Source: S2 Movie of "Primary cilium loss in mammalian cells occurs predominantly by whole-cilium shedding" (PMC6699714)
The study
The authors use long-term live confocal imaging of mouse kidney collecting duct cells (IMCD3) to follow single primary cilia as cells re-enter the cell cycle. Cells are starved of serum for 24 h so that they grow cilia, then given 10% serum.

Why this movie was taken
It is one of several examples of single cilia followed over hours; this cell received serum, and another movie shows a starved control. Cells stably express SSTR3::GFP (green), a plasma membrane marker enriched in the ciliary membrane. The line made for live imaging also carries mCherry-PACT, a centrosome marker, but no red is evident in the two frames supplied. The view is a single panel, apparently a side view of a 3D rendering of confocal stacks (0.5 µm slices), with the apical cilium pointing up. Stacks are about 90 s apart; the printed clock runs from 0:00:00 to 9:02:48. Playback is 45 frames per second. Scale bar 10 µm.

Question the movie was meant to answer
How do the length and appearance of a primary cilium behave over time after serum is added?

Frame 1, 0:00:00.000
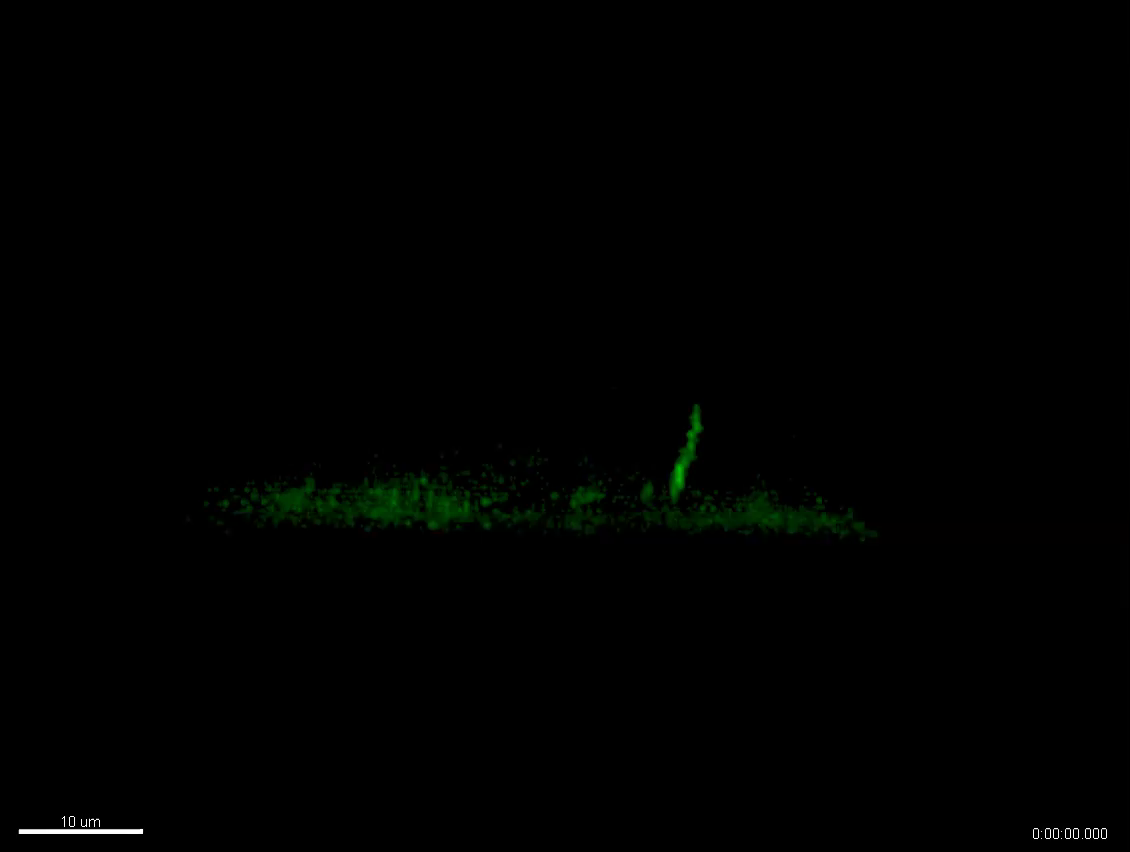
This kidney collecting duct cell is in its quiescent, ciliated state: after 24 h without serum, it holds a single primary cilium of about 7-8 µm upright from its apical surface. A primary cilium is a microtubule axoneme built on the mother centriole (the basal body) and sheathed in a specialised membrane. Intraflagellar transport maintains its length by balancing tubulin delivery at the tip against removal, while a transition zone at the base helps keep its membrane composition distinct. That selectivity shows here: SSTR3::GFP, a receptor concentrated in ciliary membrane, marks the shaft more strongly than the low, speckled cell layer below, where the reporter is probably in plasma membrane and vesicles. The shaft is continuous but uneven, strongest in its lower part, perhaps from patchy receptor or transport cargo, though weak signal could contribute. The centrosome marker is not visible, so the basal body's position is inferred.

Serum pushes such cells back toward division, when the centrioles must be freed to serve the spindle poles. The experiment asks how the cilium is lost, if it is: gradual shortening would suggest axoneme disassembly and resorption, whereas abrupt disappearance at full length would point to severing near the base. SSTR3 reports membrane, so the axoneme's behaviour must be inferred.

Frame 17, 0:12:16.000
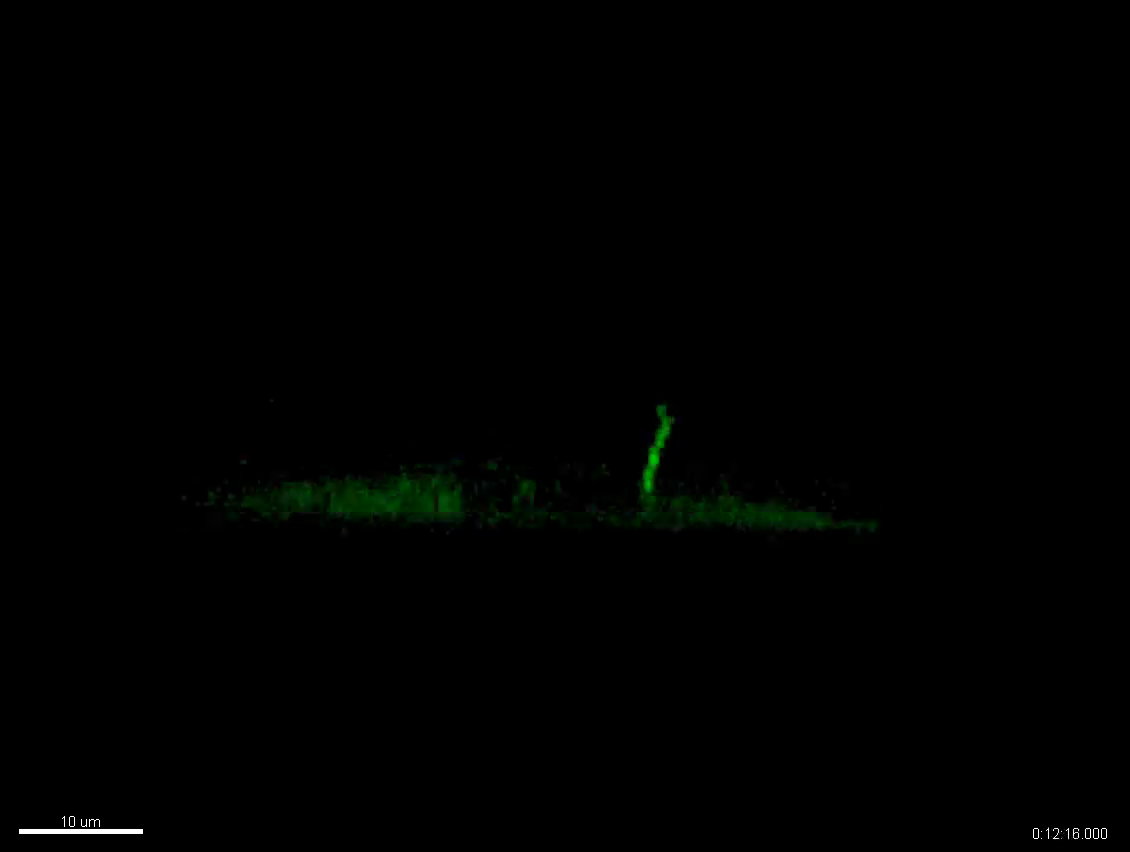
The cilium keeps its length through the first 12 minutes of the record, still about 7-8 µm, and SSTR3::GFP still marks it far more strongly than the cell below. Neither resorption nor severing is evident, so axoneme maintenance and the ciliary membrane's distinct composition both appear intact. Cell-cycle re-entry usually takes hours, so early stability says little about how this cilium will eventually be lost.

What does change is position and posture. The cilium's base drifts steadily about 2 µm along the cell layer, probably because the basal body or the apical cortex anchoring it shifts, although movement of the whole cell is possible. The shaft's tilt and curvature vary without a consistent trend, as expected of a flexible, nonmotile cilium moved by fluid or by its base. A side bump and a nearly separate spot at the tip appear only transiently; movement during the stack could create them, so they are not good evidence of membrane shedding.

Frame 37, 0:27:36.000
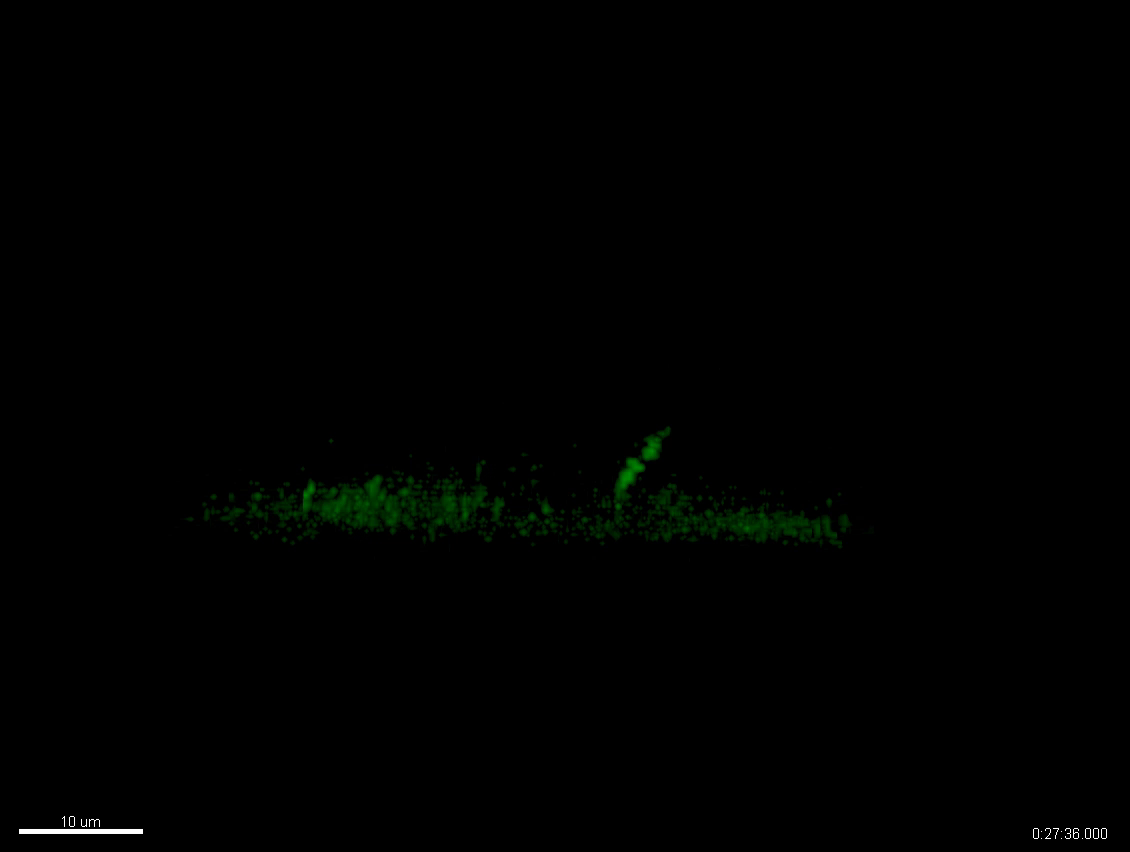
The cilium is still being maintained at about 7 µm nearly 28 minutes into the record, so neither the gradual shortening of resorption nor severing has begun. SSTR3::GFP still stands out along the shaft against the cell below, which suggests that the ciliary membrane remains distinct.

The cilium's posture does change, and late. Its base holds nearly still until about 21 minutes, then shifts roughly 2 µm along the cell layer while the tip stays almost over the same place, so the shaft goes from nearly upright to a clear lean. The basal body or its apical anchorage has probably moved or pivoted; fluid pushing on the shaft could add to the lean but would not by itself shift the base.

During this motion the shaft looks beaded, and a spot briefly sits apart from its tip. Bending between optical slices could break up the image this way, so with length unchanged, fragmentation or membrane shedding is not established. A separate bright particle above the cell appears once and cannot be traced to the cilium.

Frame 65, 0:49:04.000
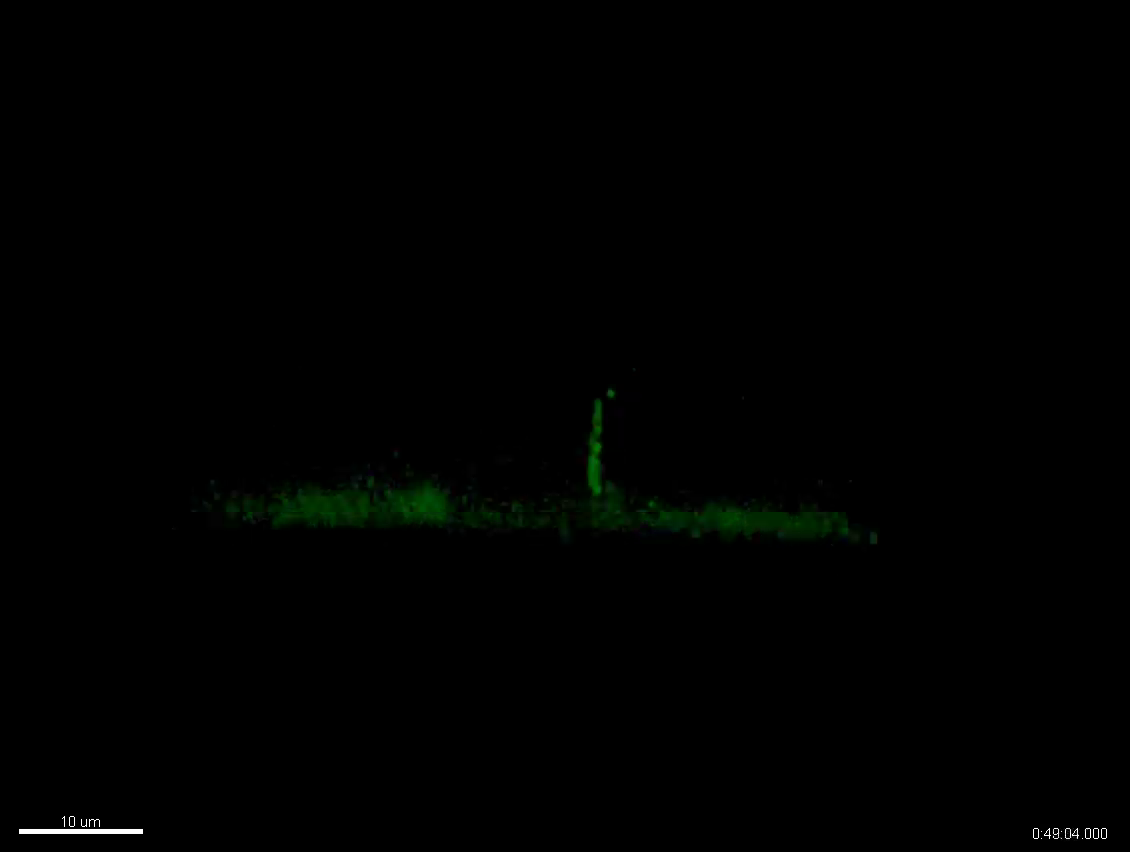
The cilium is still being maintained 49 minutes into the record: SSTR3::GFP marks a shaft of about 7.5 µm, and its variation between roughly 6 and 8 µm shows no trend. Neither resorption nor severing is evident, and the reporter's continued contrast with the cell suggests that the ciliary membrane remains distinct.

The lean proves reversible. The cilium comes most of the way back toward upright by about 34 minutes and is nearly vertical now, while its base drifts about 2 µm along the cell layer. The basal body or its cortical anchorage probably shifts gradually, with an elastic axoneme and changing fluid forces contributing to the recovery. A mid-shaft kink near 43 minutes is gone three minutes later, so it was either a passing bend or movement during the stack.

A bright spot now sits about 1 µm beyond the tip. In other work, serum-stimulated cilia can release vesicles from their tips, but one appearance without lasting shortening cannot establish release here.

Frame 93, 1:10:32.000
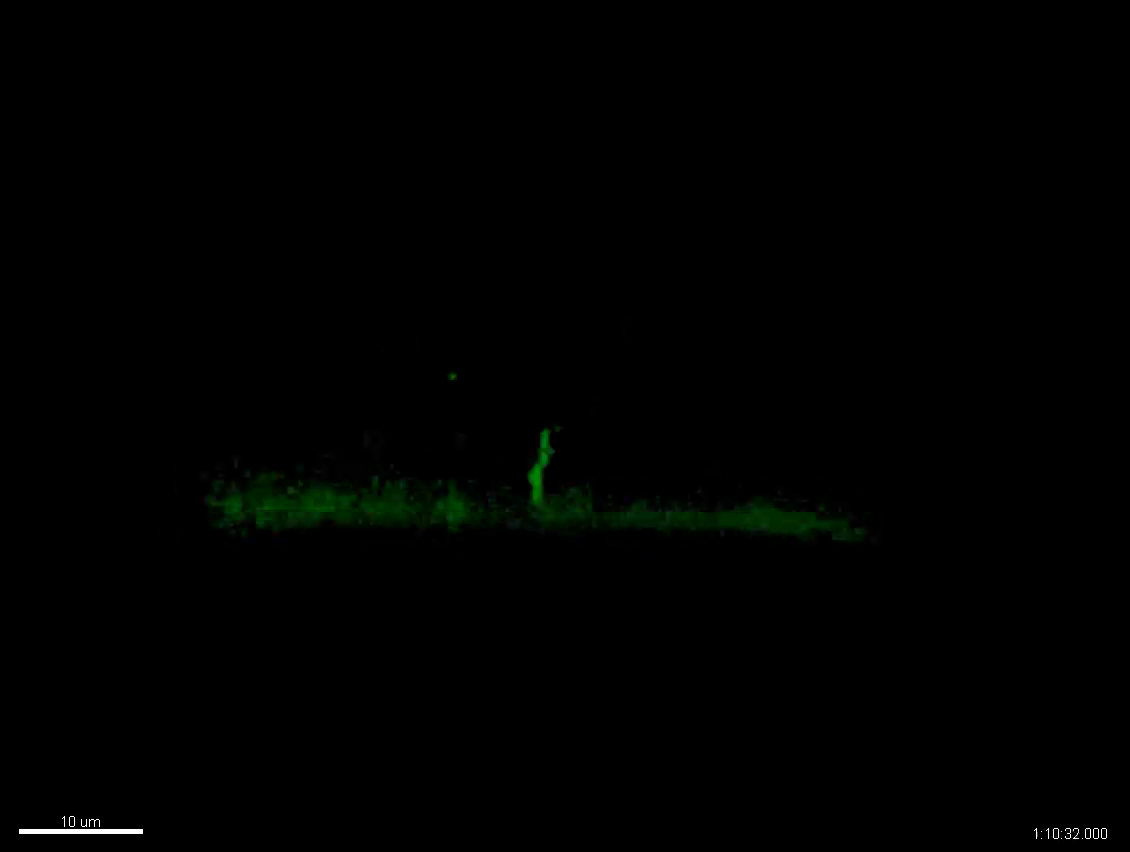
The cilium's record now hints at shortening for the first time, but resorption is not yet established. The SSTR3::GFP-marked shaft appears to lengthen from about 7.5 to 9-9.5 µm by 55 minutes, then declines through successive views to about 6 µm now. Axoneme disassembly could cause this decline, as could loss of distal membrane, but 6 µm is within the earlier range, and bending toward the viewer or movement during the stack could distort the apparent length. The attached shaft shows that the whole cilium has not been severed.

Near 67 minutes, two spots sit just beyond the tip, and three minutes later the shaft is shorter, with a lone particle about 9 µm away. That order fits release of tip material, but the particle's origin cannot be traced.

The base meanwhile travels about 5 µm along the cell layer, mostly steadily after 52 minutes, its largest excursion yet. The basal body and its cortical anchorage probably shift together, although whole-cell movement remains possible.

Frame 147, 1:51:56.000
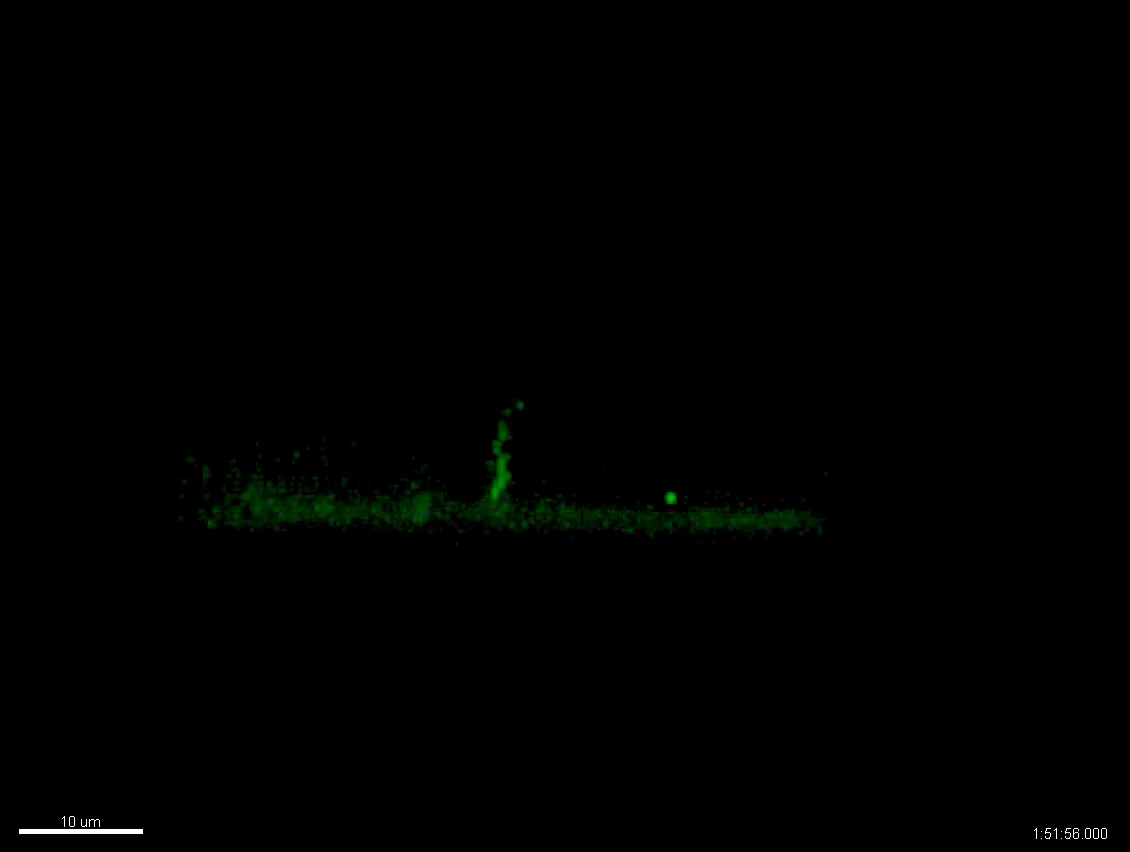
The cilium has not been lost: the shortening suggested at 1:10 does not continue, and that dip was most likely bending or movement rather than sustained resorption. Traced along its bends, the SSTR3::GFP-marked shaft measures about 8-9 µm from 1:24 to 1:44 and about 7.5-8 µm now, with no downward trend, so axoneme maintenance probably persists nearly two hours into the record.

The distal half is the restless part. It folds over sharply near 1:17, kinks near 1:24 and 1:32, then straightens, as expected of a flexible shaft anchored at its base. Distal gaps appear, close at 1:38 and return, which fits movement between slices better than lasting fragmentation.

Isolated particles also appear, including twice below the cell layer, where tip release is an unlikely source. They weaken the case that the earlier particle came from this cilium. The base ends about 3 µm away, but the cell layer's edge shifts similarly, so whole-cell movement or sample drift could explain it.

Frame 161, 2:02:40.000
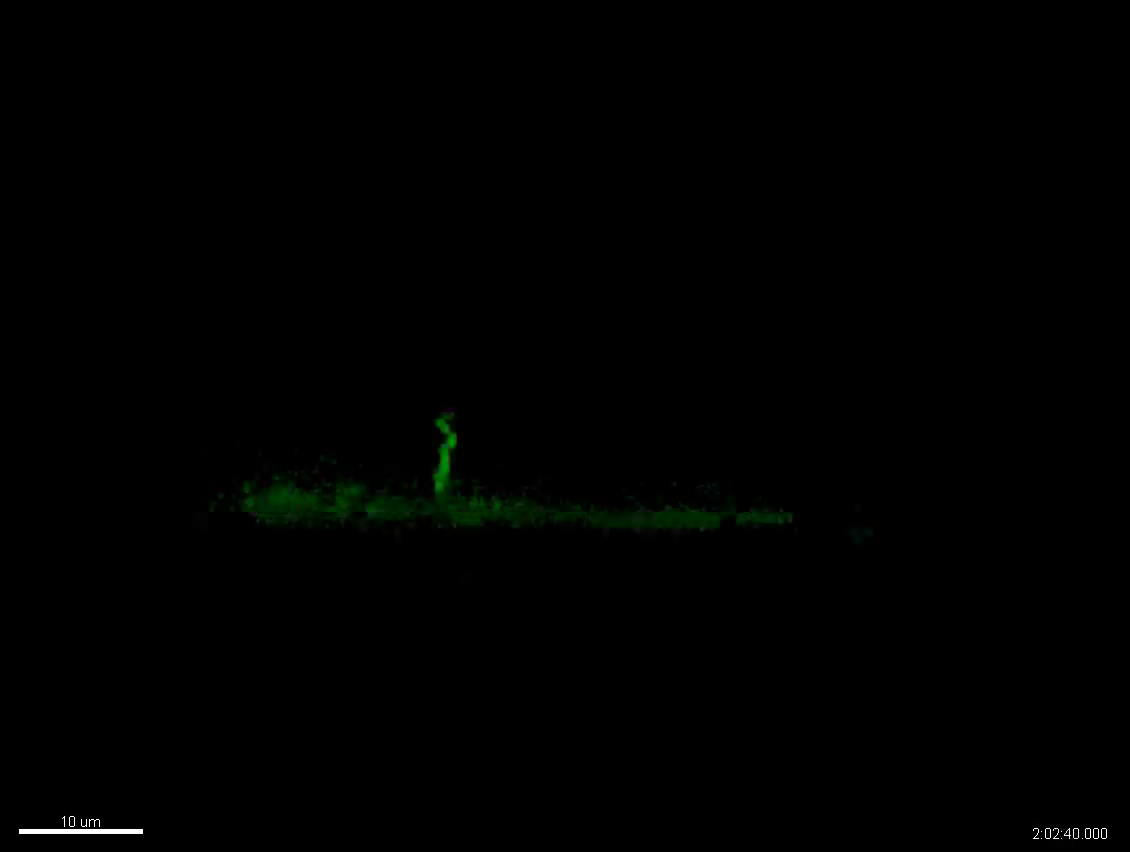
The cilium is still being maintained just past two hours, neither resorbed nor severed: traced along its bends, the SSTR3::GFP-marked shaft is about 7-7.5 µm, against roughly 8-9 µm early in this interval. That small drop is within the earlier range, so it cannot yet be read as axoneme disassembly.

The most telling event is an apparent break. At 2:01 the lower shaft bends sharply sideways while distal pieces sit above it, out of line; about 90 s later one continuous shaft with a curled tip stands there. The rapid return to continuity argues against scission and suggests that the flexible cilium swung while the stack was being collected.

The base moves about 4 µm. Most of this occurs by 1:57, when the layer's edge shifts by nearly as much, so whole-cell movement or sample drift probably dominates. The final 1-1.5 µm comes with that edge almost still, which fits local movement of the basal body or its cortical anchorage, or a pivot of the shaft.

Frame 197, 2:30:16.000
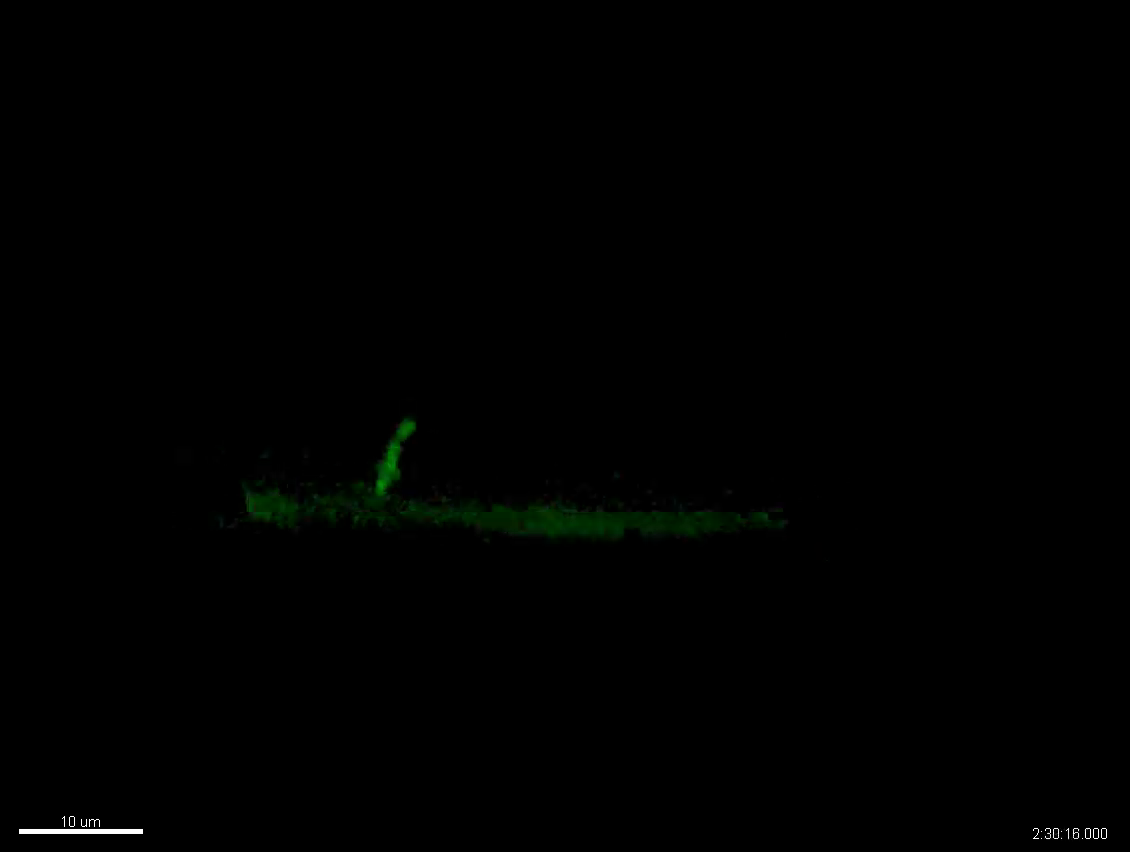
The cilium remains attached at two and a half hours, but may be shortening very slowly. The SSTR3::GFP-marked shaft measures about 6.5-7 µm through most of this interval and 6-6.5 µm now, down from 8-9 µm before 1:44. That would fit axoneme disassembly slightly outpacing assembly, but earlier dips recovered and tilt in depth could hide length, so resorption is not established.

The base travels about 5 µm along the cell layer: some 3 µm by 2:12, little until 2:21, then nearly 2 µm more. The layer's edges stay almost still, so the basal body and its cortical anchorage, or the cell carrying them, probably move locally. If those edges mark only the imaged volume, drift remains possible. The shaft swings from upright to a lean between 2:12 and 2:16 while its base barely moves, suggesting fluid force or pivoting.

A spot just beyond the tip at 2:25 is gone now. Without a traceable particle, vesicle release remains a guess.

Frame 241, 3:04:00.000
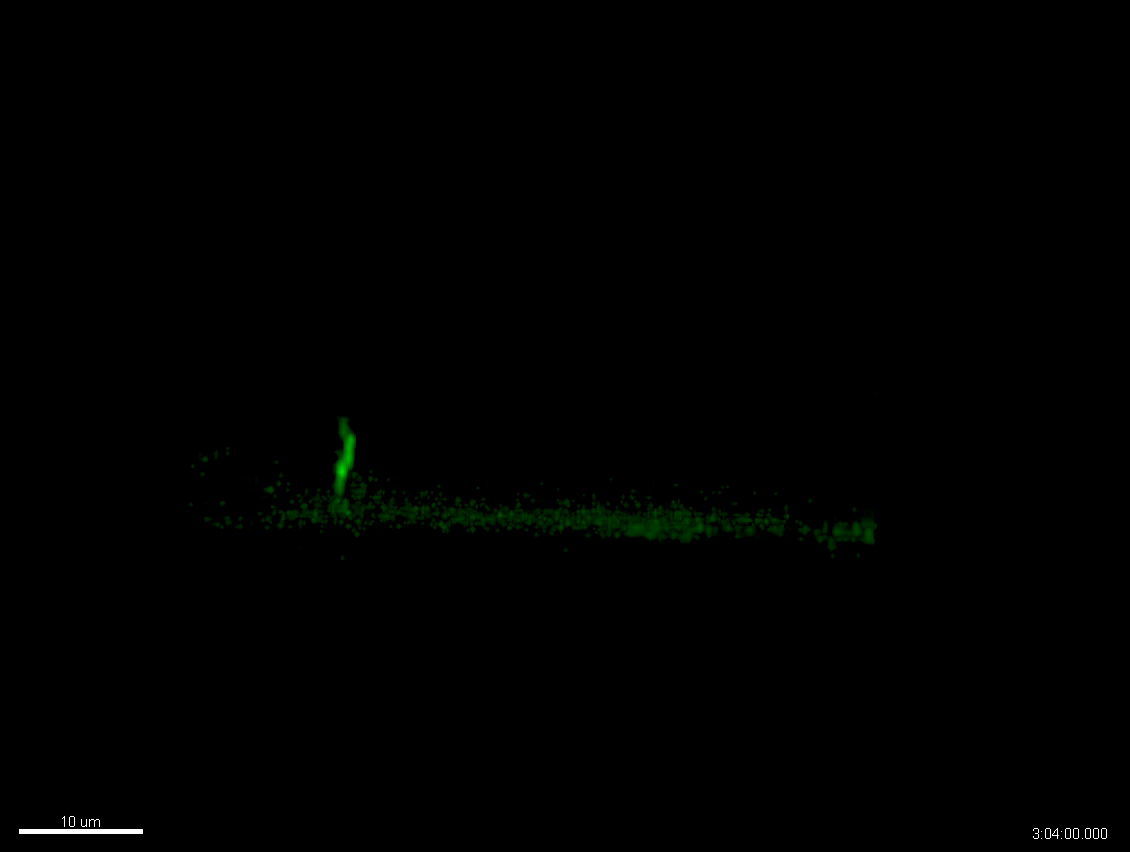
The cilium is still attached at three hours, and the slow resorption suggested at 2:30 now looks less likely. The SSTR3::GFP-marked shaft measures only about 5-5.5 µm from 2:36 to 2:52 and about 4.5-5 µm at 2:58, then 6.5-7 µm now. Regaining roughly 2 µm in six minutes would be fast for axoneme assembly, so the shaft probably tilted in depth or its dim lowermost part blended into the cell. Some real shortening since before 1:44 remains possible, but steady disassembly is not shown.

The base moves about 3 µm along the cell layer, mostly by 2:47. The layer's densest region shifts the opposite way, so uniform drift is unlikely; the basal body and its cortical anchorage probably move with local cell-shape change. The shaft swings closer to upright and now has a kink near its tip, consistent with passive bending. Isolated particles below and far from the cilium cannot be traced to it.

